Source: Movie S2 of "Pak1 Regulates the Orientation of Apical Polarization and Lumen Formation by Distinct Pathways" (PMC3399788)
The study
The authors grow Madin-Darby canine kidney (MDCK) epithelial cells in three-dimensional gels and test what the kinase Pak1, an effector of the small GTPases Rac1 and Cdc42, does in epithelial organisation.

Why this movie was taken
It follows living cell clusters in a 3D collagen I matrix. The cells carry a myc-tagged, constitutively active Pak1 (L107F mutant, CA-Pak1) under Tet-off control; doxycycline was left out, so the mutant is expressed. Companion movies show control cells with doxycycline and cells expressing active Pak1 that cannot bind PIX. Single greyscale panel, transmitted light (differential interference contrast according to the methods), no fluorescent marker. The caption gives one image every 11 min (the methods say 10 min); the printed clock runs from 0 to 2700 min. The text says clusters were about 3 days old at the start, but the figure legend counts time from plating, so their age is uncertain. No scale bar in the frames.

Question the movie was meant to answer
How do the shape, size, position and movement of clusters and cells expressing active Pak1 behave over about two days in collagen?

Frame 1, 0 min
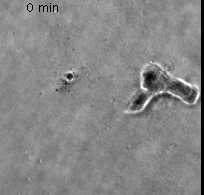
A small group of MDCK kidney epithelial cells is embedded in collagen I, and it is already branched rather than round. In other work, single MDCK cells in such gels divide, sense the matrix through integrins, and organise into a cyst: one layer of cells with basal sides on the collagen and apical sides around a fluid-filled lumen. Cadherin junctions hold the layer together, while Rac1 and Cdc42 help set its polarity and shape its actin.

Pak1 normally acts when these GTPases bind it, tuning actomyosin contraction and adhesion turnover; its partner PIX links it to adhesions. Here the L107F mutant keeps Pak1 active without that input, so the movie tests whether cells still stay together and in place.

At the start, probably only a few cells make up the cluster. A bulky, rounded body joins two elongated arms, one blunt and one drawn out to a pointed tip that may be a protrusion gripping collagen. No clear lumen is visible, though a single transmitted-light plane could miss one. The cells remain in contact, but a still cannot show whether the arms are advancing or retracting. The small granular body nearby is probably cell remains.

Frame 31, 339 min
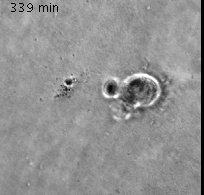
The cluster pulls in both arms and gathers its cells into a compact, rounded mass. The blunt arm does not simply retreat: it shortens by about 45 min, pushes out again as a narrower, round-ended arm by 67 min, then is mostly drawn into the body by 113 min. The pointed arm becomes a short, round lobe. Actomyosin contraction combined with release of collagen adhesions would do this over hours, and active Pak1 could promote both, though no marker here reports either.

The cluster does not settle into a smooth sphere. By 147 min a small round lobe stands out on the side facing the granular remains; it shrinks or blurs, then enlarges into a round body joined to the main mass by a neck. It is probably a cell or part of one squeezing outward; a typical bleb lasts only minutes. The older lobe beside it has faded, through withdrawal or by leaving focus. The main mass has also shifted toward the remains, which barely move, so this is more than gel drift. There is still no clear lumen.

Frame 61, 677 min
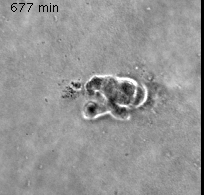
The cluster moves as a joined group, led by the lobe that was budding off. The neck widens by about 450 min, turning bud and body into one broad trunk that reaches the remains by about 508 min. The rear then follows, so the cluster really is moving. Pushing at the front and contraction at the back, with adhesions released there, would explain this, and active Pak1 could drive the adhesion turnover. The tip keeps changing shape and ends shorter and blunter.

The remains and some nearby gel particles shift toward the cluster while others farther off hold still, suggesting that the cells pull on the collagen.

The lower lobe I called faded was probably out of focus: it sharpens again, splits in two, and one part lengthens into a second arm ending in a round body, probably a cell. The new curved boundary at the rear may be an overlapping cell; it is not good evidence of a lumen. No cell has detached, so junctions appear to hold despite the disorder.

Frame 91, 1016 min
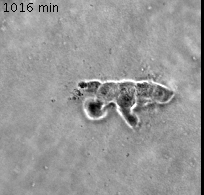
The cluster reverses its advance and stretches into a cord, with its cells mostly side by side. Within the first hour the former rear sends out a narrow protrusion, which fills with cell body by 847 min, stays blunt, then tapers to a point. The mass becomes longer and thinner, so cells have probably slid past one another rather than only multiplied. The overlapping cell at the rear may have led the way. Active Pak1 could help by loosening adhesions and preventing one stable front.

The old front near the remains hesitates: it pulls back, sends out a thin spike at 903 min, loses it, then reaches the remains with a broader lobe. The lower lobe lengthens and sharpens.

The round cell loses its bridge to this lobe and looks separate at 790 min, then sits against the old front. It either detached and rejoined or kept contact out of focus, so my claim of uninterrupted contact is less certain. Still no clear lumen.

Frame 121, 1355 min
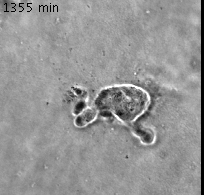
The cluster abandons the cord and gathers most of its cells back into one compact mass. Both ends withdraw: the pointed tip blunts by 1073 min and keeps retreating, while the old front leaves the remains and pulls back steadily. The mass thickens as it shortens, so cells are probably being drawn together and piling up, not being lost. Actomyosin contraction as collagen adhesions let go would explain this, as in the first retraction; neither arm becomes a lasting invasion path.

Gathering is incomplete. Where the round cell sat, several small bodies appear by 1186 min and rearrange into a chain toward the remains. Division, squeezing or fragmentation could produce them; more than five hours of roundness argues against simple mitosis. The lower arm lengthens outward on a thinning neck that is hard to see at 1299 min, then evident again.

A round outline inside the mass at 1299 min has gone by 1355 min, so it was probably an overlapping cell, not a stable lumen.

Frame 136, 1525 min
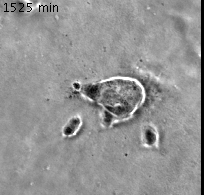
The cluster sheds cells at two places while taking one back. A lobe on the side toward the remains stretches on a neck, becomes a two-part body by 1446 min, and is apart by 1491 min, then moves a little farther out. It could be two cells or a recent division; the outlines cannot decide. The lower arm keeps thinning its neck until, between 1491 and 1525 min, the bridge disappears. Its end cell barely moves outward while the mass rounds off, so tension between a cell anchored in collagen and a contracting cluster probably broke the junction. Active Pak1 could weaken cadherin contacts or boost contraction. A bridge out of focus is possible, but two clear gaps make real detachment likely.

Meanwhile the dark cell beside the remains slides back and merges with the mass as a new cone, so it is probably a living cell, not the fragment I allowed for. Curved lines inside shift between frames, suggesting overlapping cells rather than a lumen.

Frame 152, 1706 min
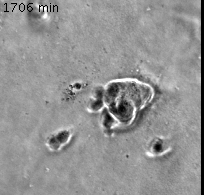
The shed cells migrate away on their own while the parent cluster smooths over, then becomes lobed again. The two-part body and the former end cell of the lower arm both move outward, beyond the slight gel drift, the two-part body mostly before about 1630 min, and neither regains a visible link over three hours. That strengthens the case for true detachment, and shows these are motile cells rather than debris. The two-part body also puts out a small round bud from 1559 min and takes it back by about 1640 min, longer than a typical bleb. The end cell first rounds up, then shows a broad, thin edge that may be a new protrusion, though a focus change could also produce it.

In the cluster, the cone broadens, sends up a short lobe at 1559 min and absorbs it by about 1649 min. The mass then withdraws from the remains. By 1706 min a two-lobed body, first hinted at 1672 min, bulges where that front had been. Probably cells lag as the bulk contracts, or overlapping ones emerge. Active Pak1 could keep adhesions too unstable for a lasting smooth surface. A second, lower cone beneath the mass persists, and the changing internal curves still suggest overlapping cells, not a lumen.

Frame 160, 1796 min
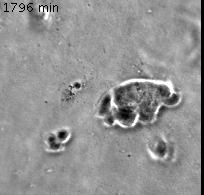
The cluster resumes collective movement, this time away from the remains, with its front extending faster than its rear follows. The far side broadens by 1740 min, and by 1751 min a rounded body, probably a cell, bulges from it. By 1796 min the bulk has filled in behind, leaving a smaller lobe at the front. Cells probably push and slide past one another as adhesions turn over. The front advances much farther than nearby gel particles shift, so this is not drift.

At the rear, the two-lobed body rounds up into one, then flattens against the mass and is drawn along, supporting lagging cells still held by junctions. The lower cone does not last: it pinches to a small round tip, which is pulled in beside the mass.

The detached two-part body shows three lobes again from 1717 min, now larger and more equal than the earlier small bud. Division, overlapping cells coming apart or fragmentation could explain this. It and the lone cell hardly travel, though both still change shape. No clear lumen appears.

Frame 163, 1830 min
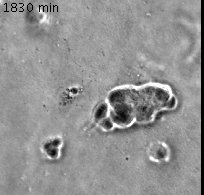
The cluster stops advancing and begins to engage the matrix again at its old rear, another change of direction rather than steady migration. Allowing for a small drift shared with nearby gel particles, the front makes no further progress, and its leading lobe flattens against the mass, probably as that cell is drawn back in. The elongated rear cell shifts slightly outward, and by 1830 min thin, straight processes extend beyond it. They appear within one 11-minute step, fast enough for actin-driven spikes gripping collagen; retraction fibres or aligned collagen coming into focus are alternatives.

The upper margin dents by 1830 min, opposite an existing notch below, so groups of cells on either side probably bulge separately instead of sharing one taut surface.

The detached three-lobed body draws into a tight trio and moves slightly farther away, so its parts still adhere. The lone cell loses its thin outer edge by 1819 min and rounds up: if that edge was a protrusion, it was short-lived.

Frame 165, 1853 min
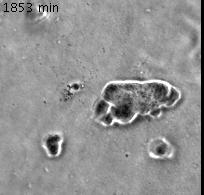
The cluster spreads at both ends, and its front cell pushes out again, correcting my reading that this cell was being drawn back in. It grows from a small cap into a broad, angular lobe by 1853 min, advancing while gel particles do not move that way. At the rear, the thin processes shorten by 1841 min and are almost gone by 1853 min, so if they were spikes gripping collagen, the grip did not last. Focus change remains possible. The main mass instead bulges outward just above the rear cells.

The upper dent fills within one step, while the middle of the lower margin draws inward and leaves a small body, probably part of a cell, more exposed there. Cells probably rearrange as contractile tension shifts, so bulging is transient.

The detached trio packs into a wedge with less distinct lobes, suggesting its parts still adhere. The lone cell's outer edge broadens slightly again, perhaps a renewed protrusion.

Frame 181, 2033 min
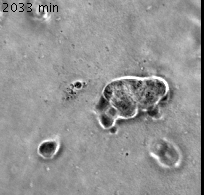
The cluster gives up its forward push and contracts from the front while its rear cells extend, so again no single leading edge lasts. The front cell shrinks to a corner by 1887 min and is smoothed into a rounded end by 1909 min; only a small lobe reappears there later. Contraction as adhesions let go probably draws it in. The small body on the lower margin swells outward until about 1977 min and stays attached, supporting its being a cell. The rear pair stretches into a pointed cone by 2000 min, then blunts, with a tiny body beside its tip that could be a fragment or a cell portion pinching off.

The detached trio breaks up into several small lobes around 1909-1921 min, then compacts into one smooth body, its last bud fading after 2000 min, so its lobes probably packed together or withdrew. The lone cell's outer edge becomes a second lobe by 1943 min, then part of one long oval. That favours a real protrusion that filled, though division is possible.

One rounded outline persists for hours at the lower rear of the mass, sharpest from about 1898 min. It encloses dark, granular material and forms part of the outer margin, so it is probably a bulging cell or group of cells overlapping the rest, not a clear lumen.

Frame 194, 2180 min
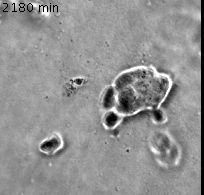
The cluster shortens and thickens, and its rear cells stand out as separate rounded bodies instead of joining a smooth epithelium. They first stretch into one curved strip along the mass by 2079 min, then part into two lobes by 2101 min and round up, still touching the cluster. The bulk withdraws from them, so contraction probably outpaces their release from collagen while junctions hold. The cell under the front likewise bulges outward on a short neck. At the front, a spike at 2079 min becomes a pointed corner, then is smoothed away: another brief protrusion. The tiny body touches the rear tip, then is left behind, favouring a pinched-off fragment.

The compacted trio rounds into a sphere by 2079-2101 min, turns ragged at 2113 min, a very dark centre surrounded by small round bulges, and within one more step is a single elongated outline, two-lobed by 2135 min. Vigorous blebbing would fit, and so would blebbing at the end of mitosis, but no chromosomes are visible and two daughters are not separated. The lone oval also shows two rounded lobes by then, with the same uncertainty. The large curved outline inside the cluster is lost by 2101 min, again favouring overlapping cells over a lumen.

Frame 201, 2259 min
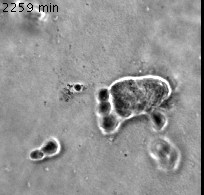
One of the cluster's rear cells probably divides, the clearest case so far. The upper rear body changes from a strip to a large sphere by 2214 min, and by 2237 min two smaller, similar bodies sit in its place, packed along the cluster's side. Mitotic rounding followed by cytokinesis fits this speed and symmetry, although no chromosomes are visible and two overlapping cells coming apart would look alike. The daughters stay attached but do not flatten into the layer, so division adds cells to the disorder.

The main mass becomes thinner and slightly longer, its upper margin sinking further than nearby particles drift. At the front, a corner sharpens by 2237 min, then rounds off: another brief protrusion. Pale, blurred outlines lie beyond its upper corner from about 2203 min, and small dark bodies sit just outside the lower front rim from 2237 min, probably cell portions at another depth or squeezed outside the edge.

The compact detached body beyond the rear cells grows a bud from its outer end. The bud enlarges for about an hour behind a narrow neck, too long for a typical bleb, so a cell or cell portion is probably squeezing outward. No clear lumen appears.

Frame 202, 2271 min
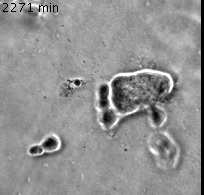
The cluster changes shape locally but does not travel: the apparent jump is shared by the gel particles and remains, so it is drift of the whole gel. Beyond that shift, the front extends slightly and the upper rear margin fills into a squarer shoulder, probably as cells inside push outward, another small reshaping like the earlier ones.

The two presumed daughters narrow and press together along the cluster, and the cleft between them becomes less distinct. Renewed cell contact after division would fit, but so would two overlapping cells, so division remains probable rather than proven. The rear cell below them changes from round to pointed without its tip advancing, suggesting it is being stretched between the cluster and a collagen grip. The cell under the front elongates too, with a clearer neck to the mass, so it is still attached.

The detached body's bud now looks two-part, which could be constriction, a second small cell portion or early fragmentation. The lone oval cell hardly changes.

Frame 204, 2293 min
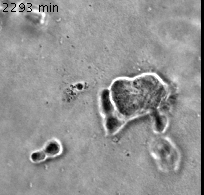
The cluster's bulk pulls in at the front. Allowing for continued gel drift, the edge first blurs, with an inner boundary showing just behind it at 2282 min. By 2293 min the smooth rim is lost there and the mass ends farther back. Dark, streaky material lies beyond it, continuous with the small dark bodies that were already outside the lower front rim. So this retraction probably uncovers cell portions left outside the edge rather than creating all of them, though retraction fibres may add to them and a front cell moving out of focus could look similar. The upper margin dents again into two bulges, so tension is still not shared evenly around the surface.

At the rear, the bulk withdraws from the lower cell, whose tip hardly moves beyond the drift, and the cell widens into a triangle. That supports stretching between junctions and a collagen grip. The two presumed daughters now look like one continuous strip, which weakens my case for completed division without excluding tight contact.

The detached body's bud enlarges slightly and loses its inner constriction, arguing against early fragmentation.

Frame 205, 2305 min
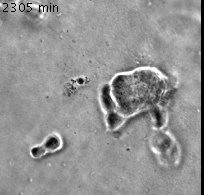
The cluster pauses its front withdrawal and evens out its surface. Allowing for the continuing shared gel drift, the main mass ends at about the same place, or slightly farther forward, while the streaky material beyond it stays fixed relative to the collagen. This fits cell portions, or retraction fibres among them, still gripping the matrix, although focus could contribute. The faint rounded edge beyond the upper front, seen on and off since about 2203 min, shows clearly beside the streaks, perhaps a front cell partly out of plane.

The upper dent becomes shallower within this step, and the mass bulges down toward the triangular rear cell, narrowing the space between them. Cells inside probably shift as contractile tension redistributes. The triangular cell's tip stays in place, consistent with an anchored cell. The presumed daughters remain one continuous strip, so completed division is still unproven.

The cell under the front comes very close to the lone oval cell, but contact cannot be established in one focal plane. The detached body hardly changes, and no clear lumen appears.

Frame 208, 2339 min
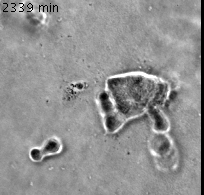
The cluster restores its front edge and pushes its upper rear corner outward, turning from a dented mass into a flat-topped wedge. After allowing for the continuing gel drift, the front regains a continuous rim from 2316 min and ends slightly farther out by 2339 min, so the earlier withdrawal was brief or partly a focus change. The streaky material beyond it shrinks to small dark bodies, favouring a thin cell portion or fragments over retraction fibres alone.

The upper dent disappears as the rear corner extends, probably because cells inside push out while tension stretches the margin between them.

The rear strip gains a rounded end with a faint constriction below it, so two bodies are again possible, but division remains unproven. The triangular cell keeps its tip in place while its border with the mass blurs, suggesting overlap or closer contact. The cell under the front now appears to abut the lone oval cell, though overlap in depth could mimic this. The detached body's bud rounds up behind a clearer neck. There is still no clear lumen.

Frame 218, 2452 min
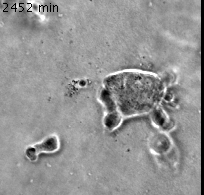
The cluster loses its smooth front again and draws its bulk back while cells or cell portions at the front stay behind, so the restored rim I described did not last. By 2361 min the rim breaks up into lobes and streaks. A small round body emerges there by 2395 min, and by 2452 min it sits outside a newly continuous edge. The streaky material is therefore probably thin cell portions rather than retraction fibres alone, though cells moving into focus could contribute.

The bulk becomes more even as its lower margin fills. At the rear, the strip lies nearly flush with the mass by 2418 min, then bulges out again, while the triangular cell rounds up; tension on it has probably eased. The cell under the front grows a small lobe toward the lone cell, whose outer part thins or defocuses.

The detached body's bud moves outward on a longer neck and becomes two-lobed, perhaps by constriction or fragmentation. No clear lumen appears.

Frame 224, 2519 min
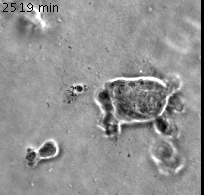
The cluster's bulk rounds off while the cells around it stay separate, and its lower rear cell changes abruptly. That cell goes from pointed to nearly spherical by 2508 min, then within one step becomes a ragged group of small bodies with bright spikes. Violent blebbing or cell death would fit. Division after mitotic rounding is possible, but no two matching daughters are visible. A focus shift accompanying the gel drift in that step may exaggerate the change.

The front regains a continuous rim, leaving the outer cell portions outside. A knob at the upper rear corner at 2497 min is absorbed by 2519 min, another brief bulge. The rear strip shows two dark bodies again, favouring two cells.

The detached body draws in its long neck and rounds up, while its bud splits into several small lobes, now favouring fragmentation. The lone cell's outer part fills again, and a gap opens toward the cluster, so their apparent contact was transient or overlap. A pale round outline inside the mass at 2508 min does not persist as a lumen would.

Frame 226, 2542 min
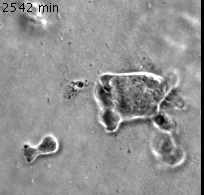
The lower rear cell recovers from its upheaval, which makes death unlikely and corrects my earlier suggestion. Its ragged bodies give way to one smooth outline by 2531 min, and by 2542 min it is a single rounded body joined to the cluster. Transient blebbing that the cell drew back in would fit, perhaps exaggerated by focus. With no two daughters visible, division has little support.

Allowing for the shared gel drift, the cluster pushes its upper rear corner outward. By 2542 min a separate small body with its own curved boundary fills that corner and overlaps the rear strip, probably a cell sliding out of the mass. The lower front edge meanwhile pulls in slightly, leaving the outer cell portions behind.

The detached body's bud draws its lobes into one wedge with two dark tips on a clear neck. That weakens my case for fragmentation and suggests a living cell portion, perhaps gripping collagen. The cell under the front again appears to abut the lone cell, though overlap in depth remains possible.

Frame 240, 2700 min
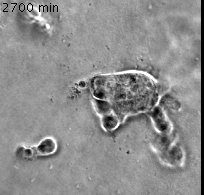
The cluster reverses once more, shifting its bulk back toward the remains. The body at its upper rear corner does not slide out as I suggested: by 2621 min one rounded edge encloses it, then this end advances to the remains or almost to them by 2655 min. These move slightly toward it, against the small gel drift, suggesting renewed pull on collagen. The front withdraws mainly after 2678 min, leaving the outer cell portions behind.

The cell under the front swells into a large oval by 2599 min and shows two bodies by 2621 min. The elongated outline that follows still holds two dark cores at 2700 min, so two cells are likely, though whether one divided or two overlapped is unproven. With the lone cell they form an irregular chain, though contact remains uncertain. The lower rear cell stretches, then rounds up. The detached body's neck thickens, then breaks into small rounded parts by 2700 min, reviving fragmentation.

After 45 hours, this cluster has no lasting front, smooth outline or clear lumen. Unstable adhesion and contraction would fit active Pak1, but attributing this to the mutant requires the control movies.

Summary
MDCK cells in collagen are held together by cadherin junctions and grip the matrix through integrins. Actomyosin pulls on both, and Pak1 normally tunes contraction and adhesion turnover, partly in a complex with PIX at paxillin adhesions (PMC6053249). Here, where active Pak1 is expressed, a small branched cluster gathered its arms into a compact mass by 339 min. It then crawled as a group to the nearby remains, reaching them by about 508 min. Over 677–1016 min it stretched into a cord, and by 1355 min it had drawn back together. Two bodies came away: a two-part body by 1491 min, and the lower arm's end cell by 1525 min, probably when tension broke its junction. Both moved farther out. Weakened junctions are plausible, since in keratinocytes active Rac1 removes E-cadherin from the surface through PAK1 (PMC8091128), but nothing here reports cadherin.

Afterward the bulk advanced away from the remains (1706–1796 min), retreated, and repeatedly gained and lost lobes. Several rounded cells stayed at its edge without joining a smooth layer. Projected cell area roughly tripled over the movie, probably through division; the best candidate is a rear cell that rounded up and was replaced by two equal bodies by 2237 min, but no division was certain. By 2700 min the bulk was again near the remains, with no clear lumen.

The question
The movie answers this for one cluster. It clearly shows that this cluster stays irregular, changes shape within hours, enlarges, moves collectively and reverses direction (0, 1525, 2033, 2305 and 2700 min). It also sheds motile bodies, best seen from 1491 to 1706 min. The movements exceed gel drift, because nearby particles shift less. The cells neither form a smooth cyst nor invade steadily, and most remain joined.

The companion movies, one cluster each, look different over the same 2700 min. The control cluster rounds up into a single smooth ball that grows nearly in place. The cluster whose active Pak1 cannot bind PIX begins spiky and protrusive, becomes rounded from about 1350 min and is a smooth ball by 2700 min, though later it draws out a tapered arm. That contrast fits active Pak1, acting with PIX, keeping clusters lobed and prone to shedding. But one cluster in one focal plane per condition cannot establish typical behaviour, exact cell number or every contact, and without a scale bar there are no absolute sizes or speeds. Nor does the missing lumen distinguish the mutant, because no clear lumen can be seen in the control in this optics either.

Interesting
First, the bulk often has one continuous edge while rounded cells persist outside it (2033, 2305, 2700 min). These cells may differ in adhesion or tension, perhaps through uneven mutant expression. The pattern is clear; the cause is a guess. Staining for myc and E-cadherin, or mixing labelled cells with and without the mutant, would test it.

Second, two cells went from sphere to ragged within one step and then back to a smooth outline: the detached body at 2101–2124 min and the lower rear cell at 2508–2531 min. This could be reversible blebbing from a contractile cortex, or blebbing late in mitosis, since both rounded up first. Focus and gel shifted in the second case but not noticeably in the first, so confidence is moderate that the raggedness is real and low as to its cause. Faster confocal imaging of membrane, myosin and chromatin, with and without blebbistatin, would tell.

Third, that same detached body carried a necked bud from about 2214 min that had broken into small parts by 2700 min. It might be a cell squeezing outward, failed separation after division, or slow fragmentation. The persistence is clear, the identity uncertain. Labelled nuclei and membrane, plus a caspase reporter, would separate these.

